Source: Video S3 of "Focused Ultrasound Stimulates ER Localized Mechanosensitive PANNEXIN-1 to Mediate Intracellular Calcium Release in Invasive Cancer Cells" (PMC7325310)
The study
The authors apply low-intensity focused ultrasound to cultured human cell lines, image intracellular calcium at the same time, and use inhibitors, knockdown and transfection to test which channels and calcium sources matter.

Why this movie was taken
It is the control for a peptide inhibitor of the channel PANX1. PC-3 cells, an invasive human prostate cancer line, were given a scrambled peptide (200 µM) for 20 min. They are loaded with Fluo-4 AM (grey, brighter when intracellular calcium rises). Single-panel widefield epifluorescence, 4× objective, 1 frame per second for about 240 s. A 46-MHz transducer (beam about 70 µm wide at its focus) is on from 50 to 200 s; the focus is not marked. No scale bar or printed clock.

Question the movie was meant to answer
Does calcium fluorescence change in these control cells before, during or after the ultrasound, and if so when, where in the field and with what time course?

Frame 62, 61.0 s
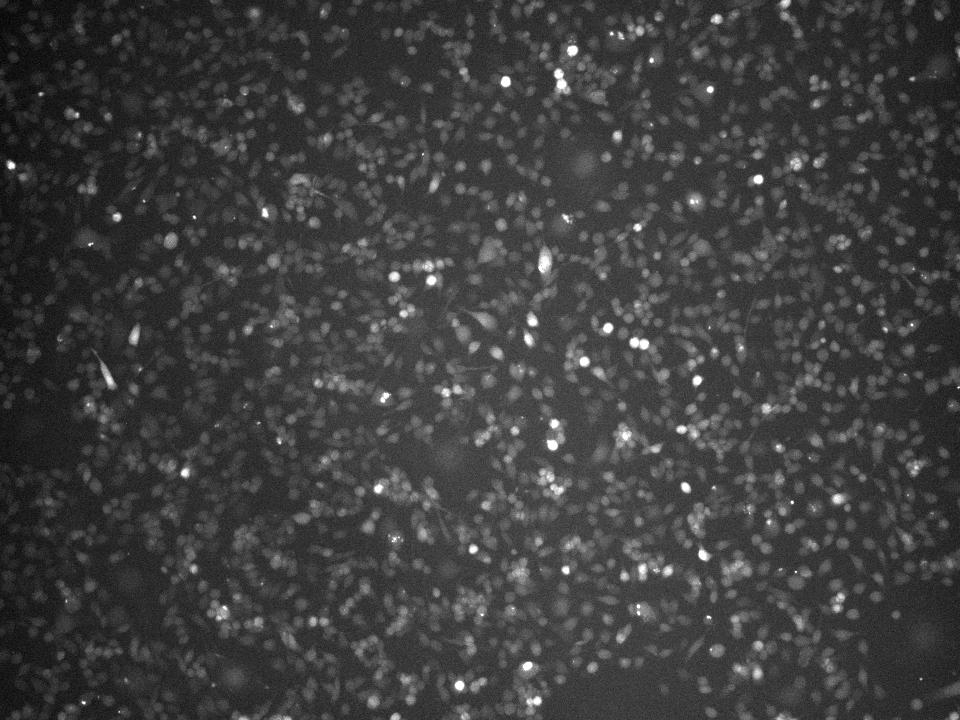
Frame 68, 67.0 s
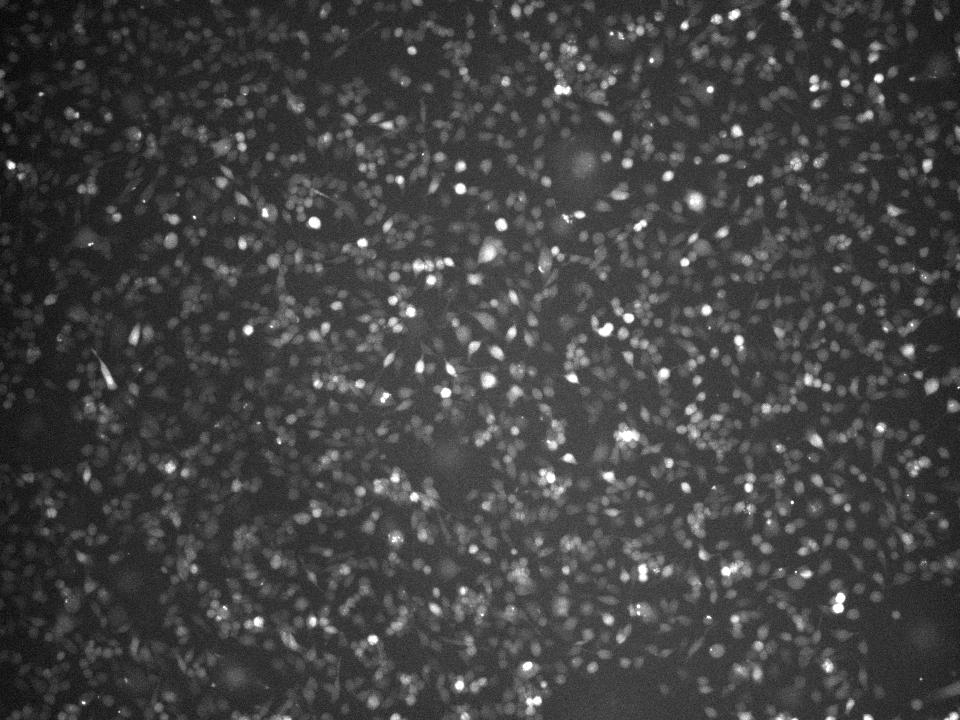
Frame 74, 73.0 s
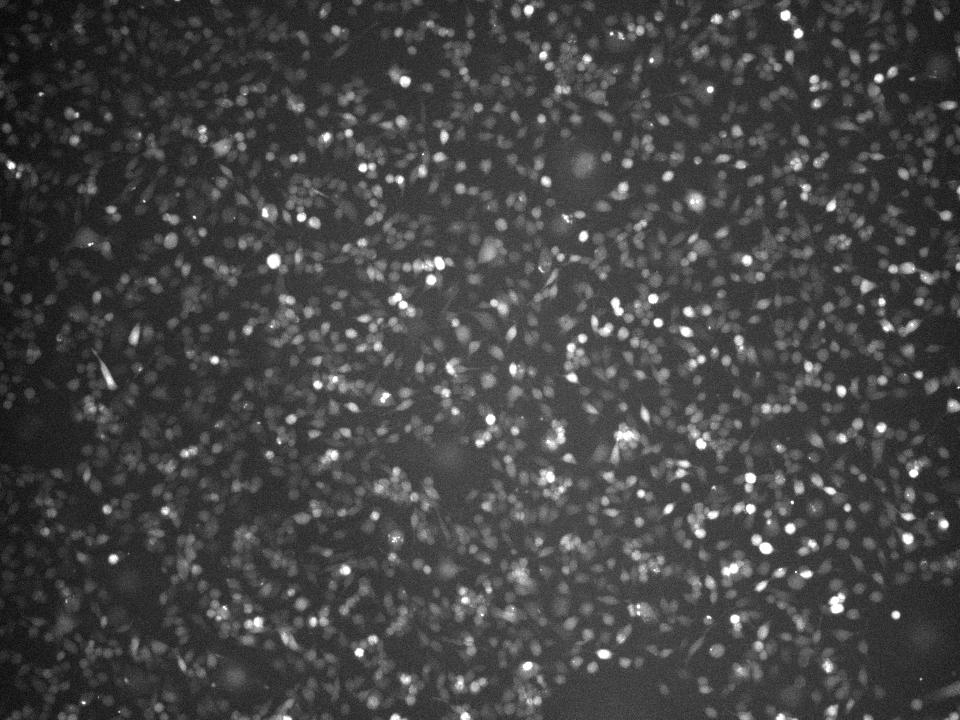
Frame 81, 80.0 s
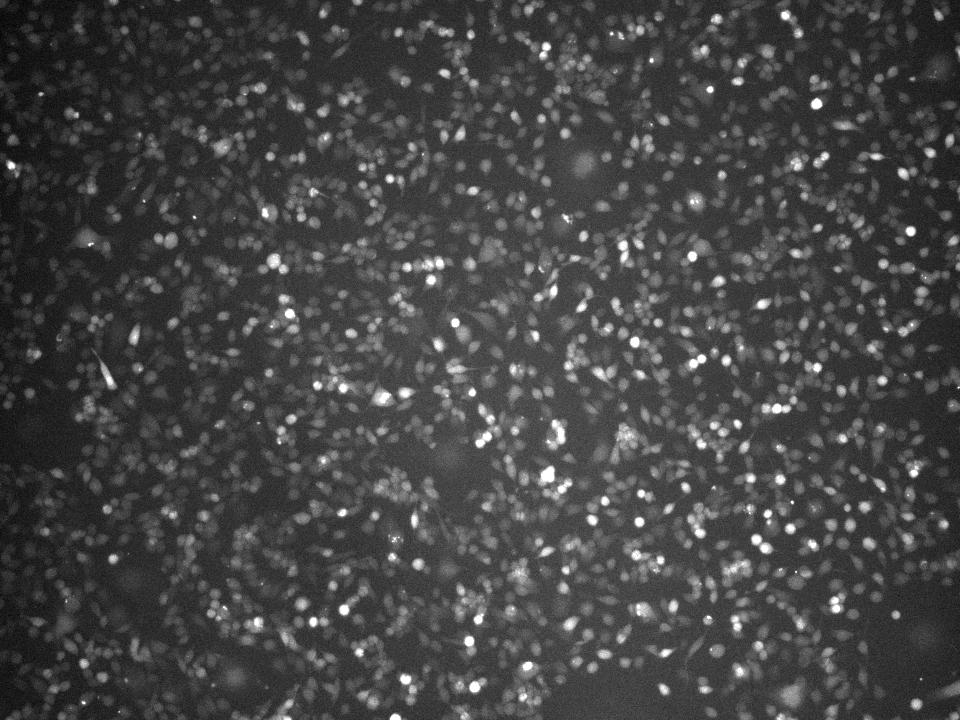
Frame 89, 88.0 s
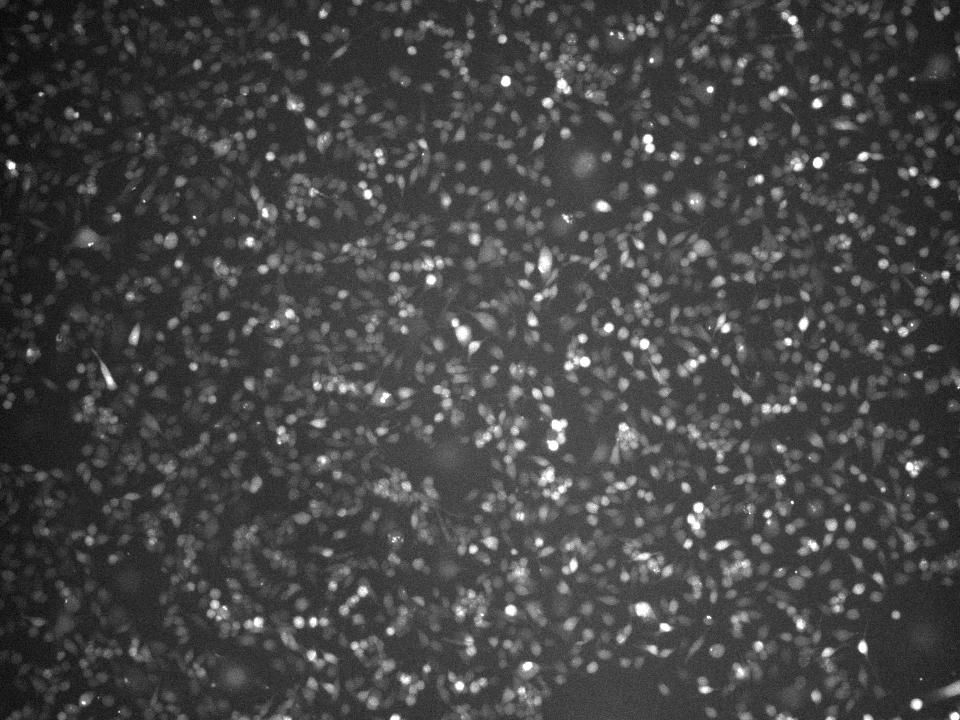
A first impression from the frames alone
Scattered early responders seem to refire on one shared schedule of about 27-30 s, contrary to my earlier 'out of step' reading. Seen: the same positions are bright in the sheets at 61, 88, 116-123, 150, 178 and 205 s, and the 150, 178 and 205 s frames look strikingly alike. Two ring cells several cell widths apart peak together near 57, 87, 115-119, 148, 176-180 and 204 s, assuming the positions are the same cells throughout. An upper-edge cell, the big spindle and a lower-right cell are bright at many of the same times. My notes and summary called the regular cells out of step; for this subset that looks wrong. Inference: either one onset synchronised cells with similar, very regular periods, or something shared (pulsed messenger, flow or ultrasound drive) keeps them in phase. Caution: several sheet times lie about 27-28 s apart, which favours noticing cells with that period, and other cells clearly follow different schedules.

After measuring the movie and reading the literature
Matching calcium rhythms, but no field-wide clock
After ultrasound starts, five widely spaced prostate cancer cells flash nearly in step about every 29 seconds, but most cells keep other rhythms, and whether those five truly share a signal cannot be settled from this movie.

The first reader saw real cells doing what was described. Five of 112 repeat firers, from the top edge to the lower right, fire near 59, 88, 119, 149, 178 and 205 s and stay within 3-6 s of one another. Positions are stable and no frame is repeated. For these five, 'out of step' was wrong.

What it means is less certain, and the evidence against my preferred account comes first. The test that counts cells following one another beat for beat cannot see a small loosely timed group: with the named cells removed, three or five implanted clock cells were missed in all 20 trials. Phase agreement at 148-172 s is also higher than when onsets and interval trains are recombined (0.209 against 0.091; corrected p = 0.020, 71 cells). It weakens without the five named cells (corrected p = 0.083). The tightest five of 20 six-beat cells are tighter than swapped trains (p = 0.03), though not than shuffled ones (p = 0.10). A shared influence on a few cells is therefore not excluded.

A clock for the whole field is unlikely. Ten implanted clock cells were found in 19-20 of 20 trials, whereas the real field has 3 followers at most against 2.9 expected (p = 0.63). Regular cells have periods from about 11 to 35 s, and the immediate neighbour of one named cell fires every 20 s. Almost all repeat firers (102 of 112) start within 57-72 s, and agreement then collapses to 0.03-0.04 by 108-116 s. Common start followed by drift, with like-period cells noticed afterwards, explains most of this. I put it at 0.72.

The other movies do not support shared timing. Two responsive PC-3 movies show neither the schedule (0 and 1 cells) nor the late rise (p = 0.126 and 0.627). Two low responders have no regular firers, so cannot test it.

The source paper plots early scrambled-peptide cells that start together and then differ in interval, without comparing phases in the passages I read. Cell-specific calcium rhythms under one stimulus are established; control HeLa cells oscillate about every 27 s.

Near neighbours match slightly more often than distant pairs (6 of 281 against 223 of 23,147, p = 0.059), but double detection could produce that. The cause of each rhythm, the ATP level and the transducer drive were not measured here. Settling the question needs repeat recordings of the scrambled condition, longer stimulation, and apyrase added after onset.

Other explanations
A. Weak partial or late re-alignment of a subset by a shared signal (ATP, flow), about 0.17. For: late coherence and tightest-five results above. Against: collapse of coherence at 100-124 s, not repeated in 2 of 2 other movies, effect weaker once the five selected cells are removed, several tests tried.
B. Field-wide clock entraining most repeat firers, about 0.02. Against: 10 implanted cells are found in 19-20 of 20 trials and no such excess is seen; background after 95 s has sd 0.056 grey levels with 12% of power at 0.03-0.04 Hz; the described drive is continuous with 1-kHz pulse repetition, although no drive log is available.
C. Coupling of immediate neighbours, about 0.15, can coexist with the main account and does not explain the far-apart five. For: 6 of 281 onset-matched pairs at 15-45 px match fully against 223 of 23,147 beyond 80 px in three movies, odds ratio 2.2, p = 0.059, pairs not independent; near-pair alignment 0.276 against 0.231 in main (largest of 60 surrogates 0.288) and 0.290 against 0.239 in Video 6 (above all 60) before stricter de-duplication. Against: Video 1 shows none; trace correlation with distance is mostly flat; double detection and stray light make false pairs.
D. Illumination, display or sampling artefact, about 0.02: traces are background-subtracted at 1 frame per second, peaks are cell-sized and not field-wide.
E. Misidentified neighbours: excluded for the five listed, true for looser 'ring' and 'lower right' labels.

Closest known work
Nearest: PMC7325310 (opened), the source; Fig. 3C-D already shows early responders with a common start and differing intervals. Left over: numbers for period and phase, and the five-cell match.
PMC3903530 (opened, passages): HeLa cells under uniform histamine have reproducible cell-specific oscillations, about 37 mHz (27 s) in controls. Same principle, different cell and stimulus.
PMC5545605 (opened, passages): same group, 38 MHz, PC-3, DU-145 and T24/83; single, double, oscillating transients; no phase comparison in passages read.
PMC2917103 (opened, passages): stochastic spike timing with interval variability, astrocytes and simulation.
PMC7290496 (opened, passages): 45-MHz ultrasound, ATP-dependent oscillations in HIT-T15; slow period 231 s; ATP synchrony proposed only as an idea.
PMC4387530 (opened, passages): asynchronous urothelial responses and the bias of selected cells.
Abstract only: PMC2857883 (ATP waves in PC3), PMC11384906 (synchronised oscillations in mesangial cells).

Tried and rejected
Rayleigh scan of peak times: main R at 29.5 s 0.063 against 0.096, p = 0.86, but its implant control failed, so this null does not count; main maximum at 41 s, p = 0.03 swapped and 0.22 shuffled; main Fano factor p = 0.05 swapped, 0.34 shuffled. Videos 1 and 6 gave p = 0.036 and 0.048 (swapped), 0.000 and 0.014 (shuffled) at 29.5 s. Matched pairs exceed own-interval shuffling in Video 1 (54 against 39.3, p = 0.01) and Video 6 (24 against 11.1, p = 0.00), but not swapped trains (p = 0.20, 0.23); shuffling destroys the shared post-onset interval trend. Their coherence over 90-190 s is at chance with train order kept (p = 0.26, 0.21), though above shuffled-and-swapped surrogates at several times. Reader's schedule: 4 matchers against 1.5 (95% = 3) swapped, 2.6 (95% = 4) shuffled; 6 against 3.1 (95% = 5) and 5.0 (95% = 6) at 6 s; not corrected for picking the schedule from these cells. Brightness overlap peaks at lags 32-34 s (0.241), not 28 s (0.202); the 150/178/205 pairs score 0.25, 0.28, 0.23 (mean 0.205, sd 0.054). Interval correlation of 0.96 between ring cell (646,341) and spindle: five intervals, selected. Spread by beat six 2.1 s against 6.3 s predicted: partly selection, so not decisive. Off-response at 202-206 s: 42 peaks against 26-38 in most earlier bins, rejected as weak. First segmentation merged a touching pair and was replaced.

